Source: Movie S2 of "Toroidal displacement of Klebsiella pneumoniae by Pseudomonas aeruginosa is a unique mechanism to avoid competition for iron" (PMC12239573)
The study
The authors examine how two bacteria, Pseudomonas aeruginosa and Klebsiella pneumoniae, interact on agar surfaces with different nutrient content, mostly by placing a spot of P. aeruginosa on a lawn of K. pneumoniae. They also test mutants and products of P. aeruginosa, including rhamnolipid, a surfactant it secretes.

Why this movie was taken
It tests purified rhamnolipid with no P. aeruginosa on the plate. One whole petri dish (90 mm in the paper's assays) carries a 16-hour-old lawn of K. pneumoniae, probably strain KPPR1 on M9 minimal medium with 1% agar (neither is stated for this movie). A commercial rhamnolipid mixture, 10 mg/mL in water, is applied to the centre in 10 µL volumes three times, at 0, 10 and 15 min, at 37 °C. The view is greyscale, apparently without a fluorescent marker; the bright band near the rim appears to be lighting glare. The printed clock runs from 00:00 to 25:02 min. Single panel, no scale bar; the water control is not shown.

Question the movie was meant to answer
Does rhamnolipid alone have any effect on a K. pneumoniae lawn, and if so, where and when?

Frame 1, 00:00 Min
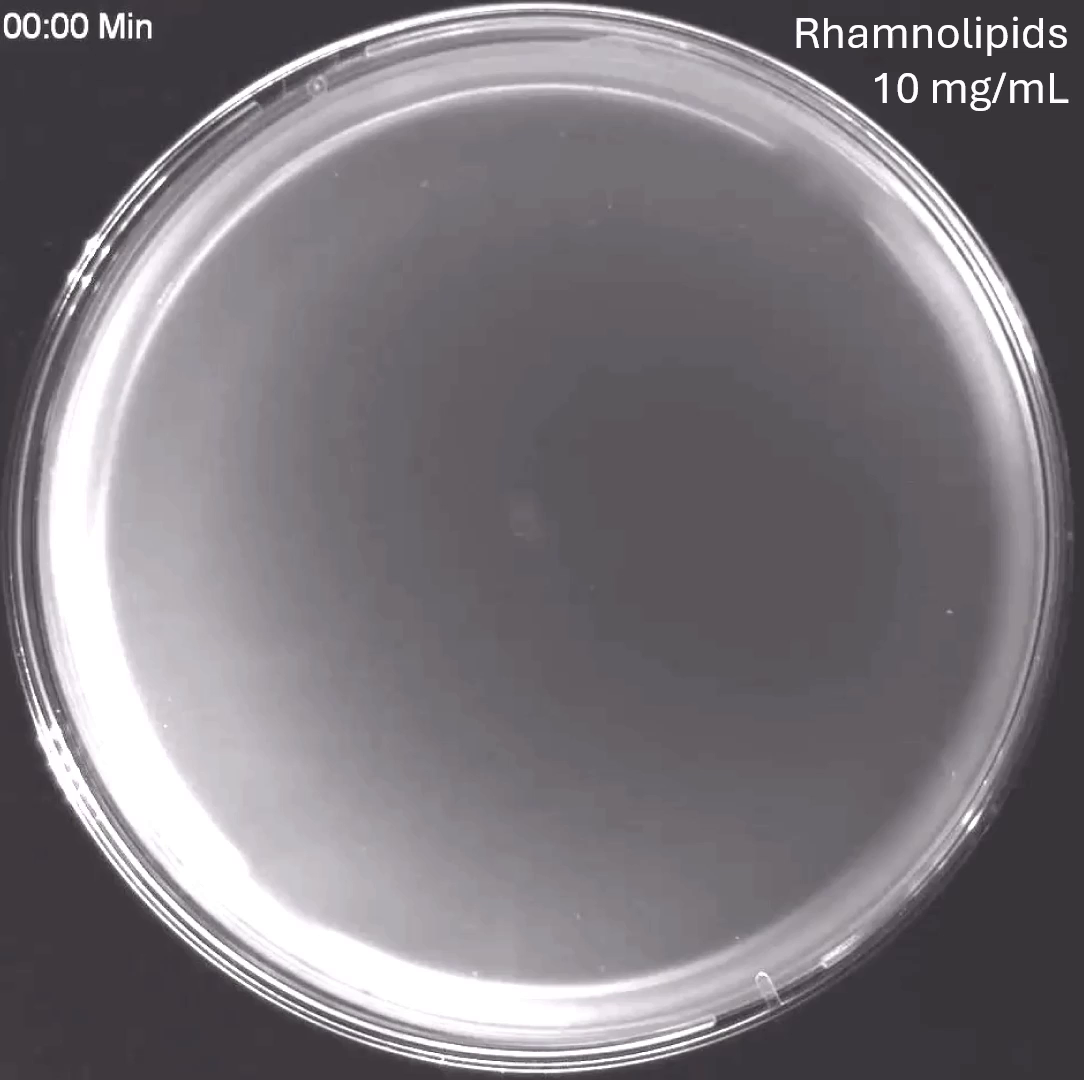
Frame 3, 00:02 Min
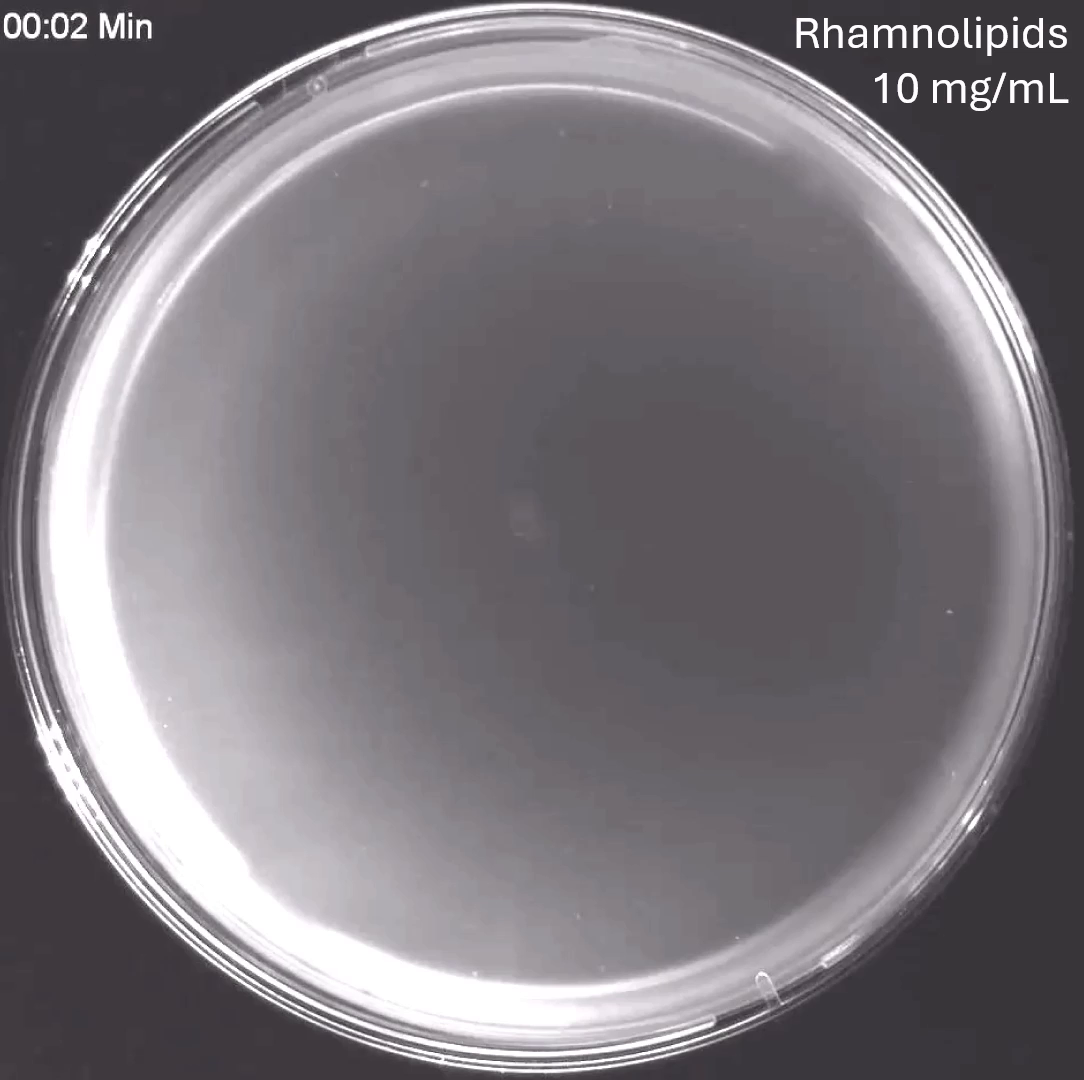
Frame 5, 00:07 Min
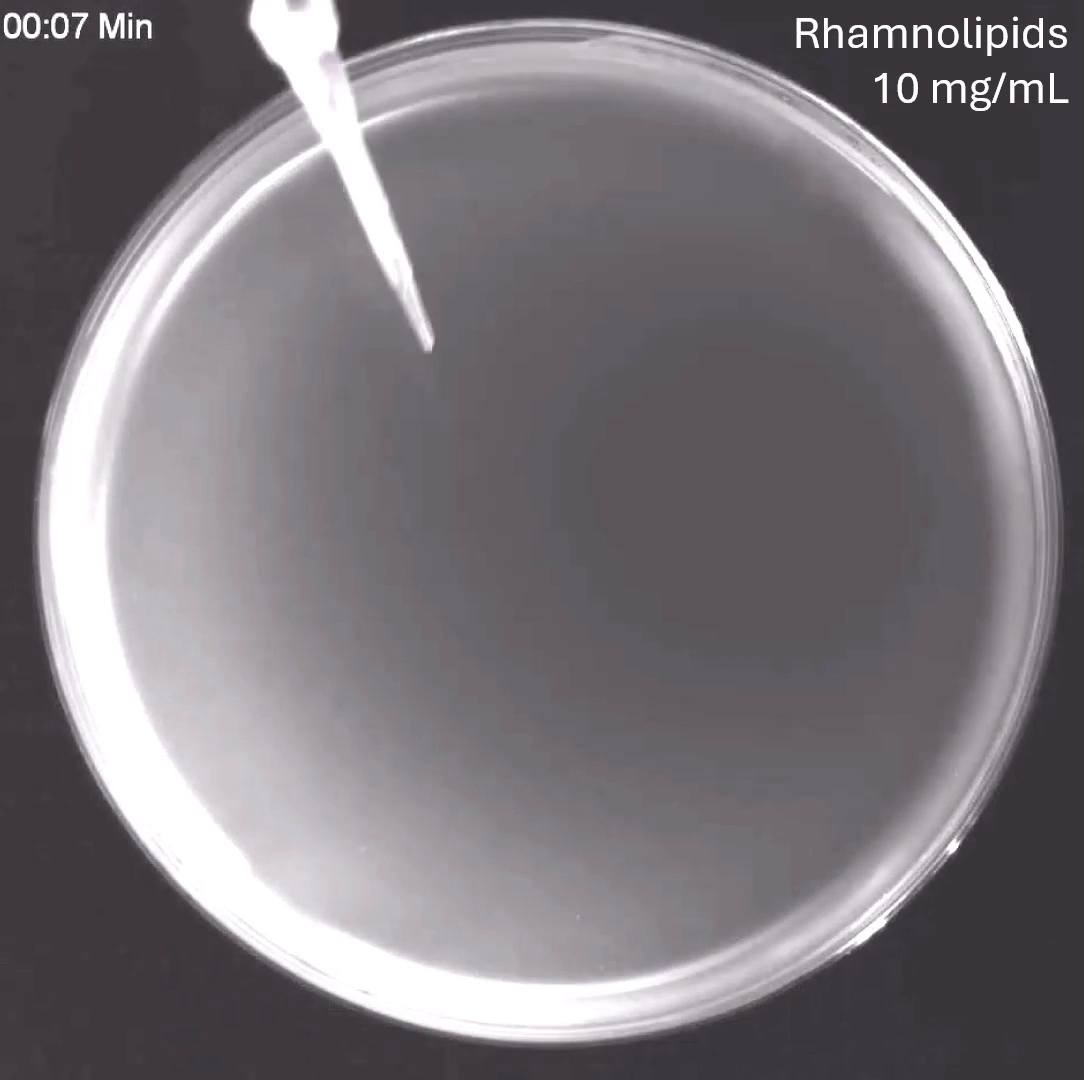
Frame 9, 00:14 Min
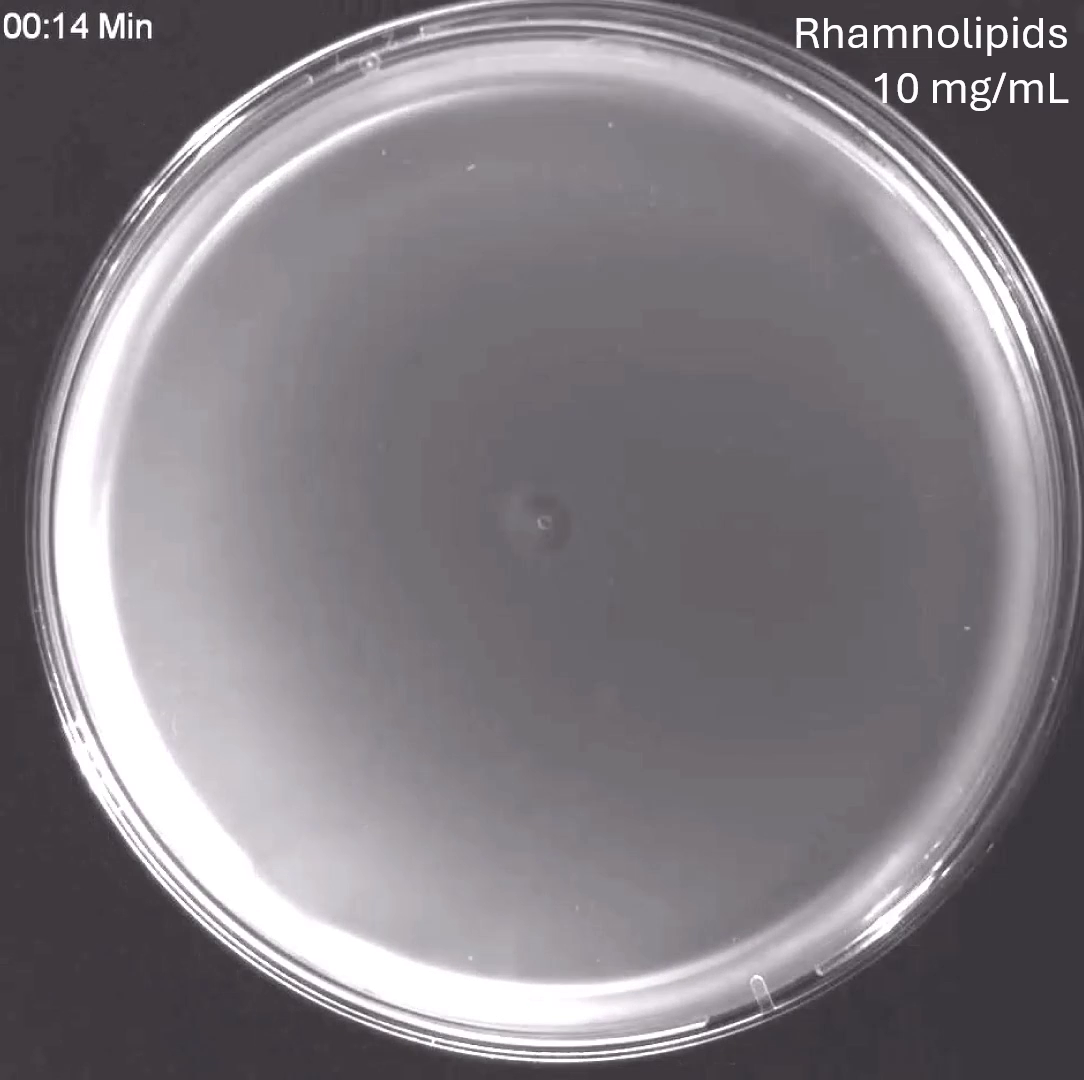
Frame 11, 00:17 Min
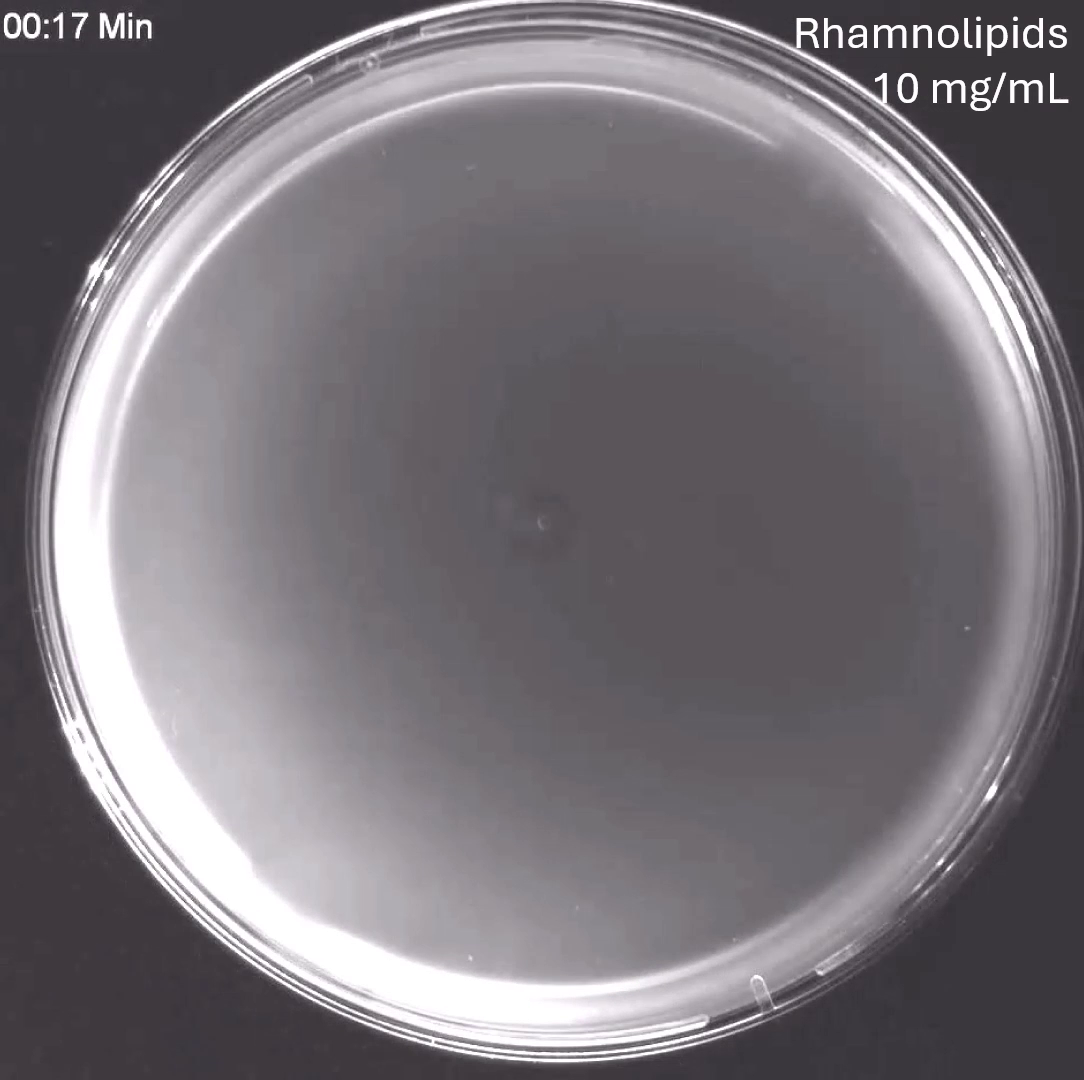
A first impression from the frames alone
After a short latency, the first rhamnolipid drop opens the non-swimming Klebsiella lawn as branching fingers. Seen: the lawn responds only under the drop for 15-20 s. Dark fingers then sprout, branch and span about 20 mm by 00:47, and slow sharply while widening and blurring. Established: this is far faster than growth or molecular diffusion, and surfactant spreading on a thin liquid film can finger. Inference: live P. aeruginosa swarms also make tendrils, so a purified product acting on another species' lawn may reproduce a similar pattern passively, with no motility or sensing. The latency suggests a threshold, such as surfactant first having to wet, hydrate or loosen the capsule-rich layer before the film can flow. Water alone is not excluded because its control is not shown.

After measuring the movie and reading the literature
Rhamnolipid drop opens one lawn in fingers
On the one plate filmed, the first of three drops of a Pseudomonas surfactant made branching dark fingers in a Klebsiella lawn within about 15 seconds, with no Pseudomonas cells added, and the fingers later merged into a disc; how the surfactant does this was not tested.

On one plate, the first of three drops of purified rhamnolipid opened a Klebsiella lawn as branching dark fingers; the other two drops did not. What drives the fingers is untested: there are no tracers, thickness or tension measurements, other surfactants, or a water movie.

The drop is seated by 00:14, irregular fingers appear at 00:27 and they branch by 00:34-00:47. Median finger radius rises from 3.9 mm at 00:22 to 9.9 mm at 00:47 but only 10.7 mm at 00:57, so the slowing precedes the next full image refresh. At 8 mm radius in the cleanest sector, seven arms cover 26% of the arc at 00:47; the arc is filled by 04:00.

Two parts of the first description need correction. A round dark ring grows before the fingers, between 00:14 and 00:22, so there is no silent latency. And the widening near one minute is largely produced by the video codec, which leaves over 90% of pixels unchanged between frames and refreshes about every 30 frames; measured area jumps by nearly half there.

The drop loses its highlight in the interval in which fingers start, and later drops stay beaded for a minute and a half or longer. I infer surfactant spreading over a thin, viscous, wet film with an unstable front, about 70% likely. Against a full account, no bright rim of displaced cells is seen in the first minute, so early darkness may be a wetted or flattened layer rather than moved cells. Later drops fell on darkened lawn, where fingers are harder to see, and drop 3 advanced an edge without fingers.

Movie S1 contains no rhamnolipid drop. There, living Pseudomonas clears one lawn with a smooth edge, which speaks against a simple equivalence. Dark branching lines do appear in the distant lawn and not in Klebsiella alone; a link is speculative.

The paper reports displacement by rhamnolipid and plots endpoint diameters, about 3.5 cm against 1.3 cm for water, three plates each. That answers the worry about water for extent, not for shape. It proposes reduced adhesion; the passages I read do not mention fingers. The nearest opened result is drop-driven branching on thin paint layers; rhamnolipid gradients are modelled as a cause of Pseudomonas tendrils. What remains new is one example in another species' lawn within seconds: a new case of a known kind, and cheap to test with tracers, bare agar and an unrelated surfactant.

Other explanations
1. Viscous fingering without a surface-tension gradient (thin drop pushing into a more viscous slime layer): about 12%. For: same branched form. Against: a 10 uL drop gives little pressure; water leaves a small round spot at endpoint. Could act together with Marangoni flow; untested.
2. Crack or tear of lawn or gel: about 6%. For: arms branch and stay in place. Against: arms fill to a disc. Search gave no paper that tests this.
3. Optical only, i.e. a wetting film over an unmoved lawn in the first minute: about 25%, and compatible with the main physics, so figures overlap. For: no bright displaced rim. Against: the dark zone lasts to the end of the movie; the paper reads it as displacement but tracked fluorescent cells only in coculture.
4. Killing or lysis: under 3%. Live/dead and Kp::GFP results in coculture argue against it; not tested for the drop.
5. Codec artefact: under 3% for the fingers; likely for part of the sudden widening at frame 33.
6. Pre-existing channels in the lawn: cannot tell; would not explain the radial pattern.

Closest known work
NEAREST, opened: PMC11079615 (passages): low-surface-tension 7.5 uL drops on a thin shear-thinning liquid layer branch by Marangoni spreading. Same: drop size, branching, complex layer. Differs: paint and alcohol, no bacteria.
PMC10540860 (opened): review of P. aeruginosa swarming; cited models (Du; Trinschek) make tendrils from rhamnolipid gradients in a thin film; says the primary mechanism is unclear. Same: proposed mechanism. Differs: own swarm, hours.
PMC10327653 (opened, passages): fluid models of tendrils need no sensing. Differs: live producer.
PMC9429929 (opened, passages): exogenous rhamnolipid lets another species spread. Differs: motile species, overnight.
PMC10540625 (opened, passages): surfactant interactions deflect swarms near S. aureus. Differs: swarms, hours.
PMC11323471 (opened, passages): non-motile staphylococci form dendrites helped by surfactant peptides. Differs: growing colonies, own surfactant.
PMC4613199: title and opening only.
LEFT AS NEW: one example of a purified rhamnolipid drop fingering through another species' mature lawn within seconds. Not found in PMC title/abstract searches; non-open physics literature was not searchable.

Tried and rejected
- Strict latency with no response: rejected; a round ring grows first.
- Widening and blurring near 01:00 as pure biology: rejected in part; codec refresh at frame 33.
- Automatic radii after frame 33: discarded, background blocks reach the mask limit.
- Dish drift: 0 px.
- Fingers after drops 2 and 3: none by the differencing that shows them after drop 1; reduced contrast there limits this negative.
- Bright displaced rim in the first minute: looked for, not found.
- First Movie S1 measurement had a wrong dish centre; replaced by a check. Values after about 17 h in a check may include the approaching bright ring and are not used.
- Power-law fit: not attempted, too few clean frames.

